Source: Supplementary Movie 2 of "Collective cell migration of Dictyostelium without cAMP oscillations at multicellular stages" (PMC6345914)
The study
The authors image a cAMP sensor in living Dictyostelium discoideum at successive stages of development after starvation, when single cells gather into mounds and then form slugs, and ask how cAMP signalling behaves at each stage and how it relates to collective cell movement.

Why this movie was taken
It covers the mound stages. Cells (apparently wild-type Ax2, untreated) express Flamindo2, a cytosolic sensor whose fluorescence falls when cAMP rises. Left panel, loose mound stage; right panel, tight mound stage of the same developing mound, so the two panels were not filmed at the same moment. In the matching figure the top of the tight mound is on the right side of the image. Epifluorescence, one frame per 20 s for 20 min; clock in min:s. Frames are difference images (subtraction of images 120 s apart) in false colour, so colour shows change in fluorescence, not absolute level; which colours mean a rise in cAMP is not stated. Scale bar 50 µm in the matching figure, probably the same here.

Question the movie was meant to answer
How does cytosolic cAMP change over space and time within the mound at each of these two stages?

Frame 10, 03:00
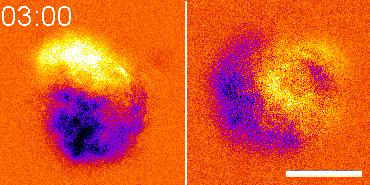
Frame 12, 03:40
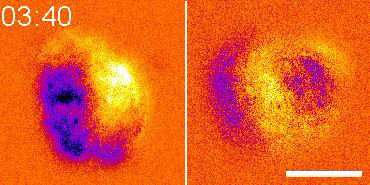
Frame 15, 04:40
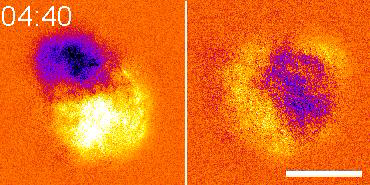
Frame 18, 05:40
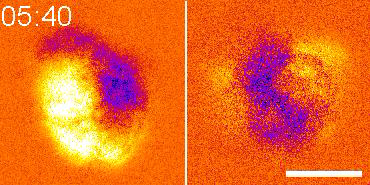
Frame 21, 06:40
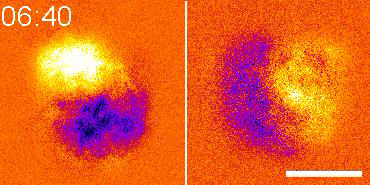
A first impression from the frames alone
The source near the top may be changing from ring-like to a curled, partly rotating one. In the first cycle the ring around the new patch is nearly complete (03:20-03:40). Later ones are open (07:40, 11:40, 16:00). Bands become S-shaped, with a weak arm curling over the top (09:40-10:00). At 16:00 the new patch faintly joins the older basal band along the upper flank, as one continuous curled arm would. On the other side the phase runs down the apical flank, then along the lower flank, then toward the base. The notes favour repeated firing near the top, but a small spiral or tilted scroll core there would also give top-first bands. Part of the early ring is the static apical patch, which could exaggerate its closure.

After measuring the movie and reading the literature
Tight mound's wave source shows no rotation
In the one tight slime-mould mound filmed here, cAMP waves keep starting near the top and spreading down with no rotating centre larger than about 12 micrometres in radius, although the looser stage of the same mound clearly has one.

First the limits: this is one mound, about four cycles, seen as flattened difference images. A test in depth cannot be run here, and a very small blurred spiral would escape my method.

When a loose Dictyostelium mound tightens, its cAMP waves stop circling and run from top to bottom. The first reader saw rings around the tight mound's source early and open, curled bands later, and suggested that the source might be becoming a small spiral. A spiral needs a point around which every phase of the cycle is met.

The described shapes are there, but S-shaped bands appear by the second wave, and the early ring is partly a static bright arc (mean +21, oscillation 5.4).

I converted colour to numbers and mapped phase. The loose mound has a rotation centre in 6 of 6 maps viewed. The tight mound has none in 61 of 61 frames at 5 px smoothing, and none in frames 8-58 at 3 px; a few edge points appear near the ends of the record. Winding is zero in 143 of 144 overlapping loops, about ten of them too weak to count. Planted local spirals of 12 micrometre radius were found in 43-47 of 47 frames, against 0 of 47 in the real source. Blurred ones of 8 micrometres were found in at most 25 of 47, and smaller ones not at all. So a face-on spiral of about 12 micrometres or more is excluded; a smaller one, or a scroll lying in the image plane, is not, but nothing points to either.

What changes is symmetry. The upper flank's delay relative to the lower shrinks from 58 to 16 s, so the lower flank falls behind, while the front further down stays nearly level. An off-centre source fits; its cause is untested. The top's own timing becomes unreliable in frames 36-49, so I do not claim one fixed earliest spot, nor that the top truly fades.

In Movie 4 a rotation centre is present in 10 of 10 loose windows and 0 of 9 tight ones, the reverse of the proposed change. Movie 9 has one in 5 of 5 early windows, then becomes unreadable.

The paper reports rotation, then top-to-bottom waves, in text and Fig. 1c, d; Figs 2, 3, 6 and Supplementary Fig. 4 add no phase map. Durston (PMC3861886) had already proposed a tip scroll feeding concentric waves, and Singer et al. (PMC6478855) leave it unresolved. The result here is a real asymmetry, an unsupported mechanism and a known main pattern.

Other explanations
1. Spiral at the top, face-on, radius at least about 12 um: excluded, 0 of 47 frames against 43-47 of 47 for planted ones. About 1%.
2. Very small walled-off spiral (8 um radius or less, one or two cells across its radius) or tight opposite pair: not excluded by the method once blurred; no positive sign. About 5%.
3. Scroll with its axis near the image plane, or twisted tip scroll: for, lower flank lags increasingly and Durston reports tip scrolls; against, top-to-base order in 5 of 5 windows and a nearly level front further down. Needs 3D. About 9%.
4. Display effect alone (static arc plus drifting offset): a real contributor to ring closure, but the flank delay change is measured after offset and linear trend are fitted. About 5%.
5. Noise or repeated frames: frame-to-frame difference 13-16.6 throughout; amplitudes 8-69 against background about 1. Under 1%.

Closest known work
Nearest to the proposed idea: PMC3861886 (Durston 2013, opened): the aggregate tip contains a scroll yet can start concentric waves in the rest of the mass, with no scroll outside the tip. Same idea; stated without a cAMP phase map.
Nearest to the data: PMC6345914 (source, opened): rotation then top-to-bottom waves, same movie; no phase map, no comment on late asymmetry.
PMC6478855 (Singer 2019, opened): cAMP waves in mounds and slugs, slug waves start at the tip, period shortens then lengthens; tip scrolls 'unresolved', most waves planar.
PMC9300675 (opened): calcium oscillations in mounds; no rotating source in passages read.
Siegert and Weijer 1995 on spiral and concentric mound waves: seen only as a reference, not found by search, not read.
Left as new: only a negative phase-map test of one mound and a measured flank lag.

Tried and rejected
Mask-edge singularities (frames 1-7) and the pair in frames 59-61: low amplitude or end of the record, gone at sigma 5. One loop of winding -1: amplitude near background. Points over the clock digits: text. First Movie 4 and 9 fits: minimum period too high, and Movie 9 tracking slid onto a stream; redone. Late Movie 9 windows with 13-24 points and R2 about 0.3-0.46: unreadable. My own earlier statement that the delay from the top grows steadily: withdrawn, top phase too uncertain in frames 36-49. My earlier claim that any small face-on spiral is excluded: narrowed to radius 12 um or more. 'Loose mounds rotate' is not general: the gbfA-null loose mound in Fig. 6e looks concentric.

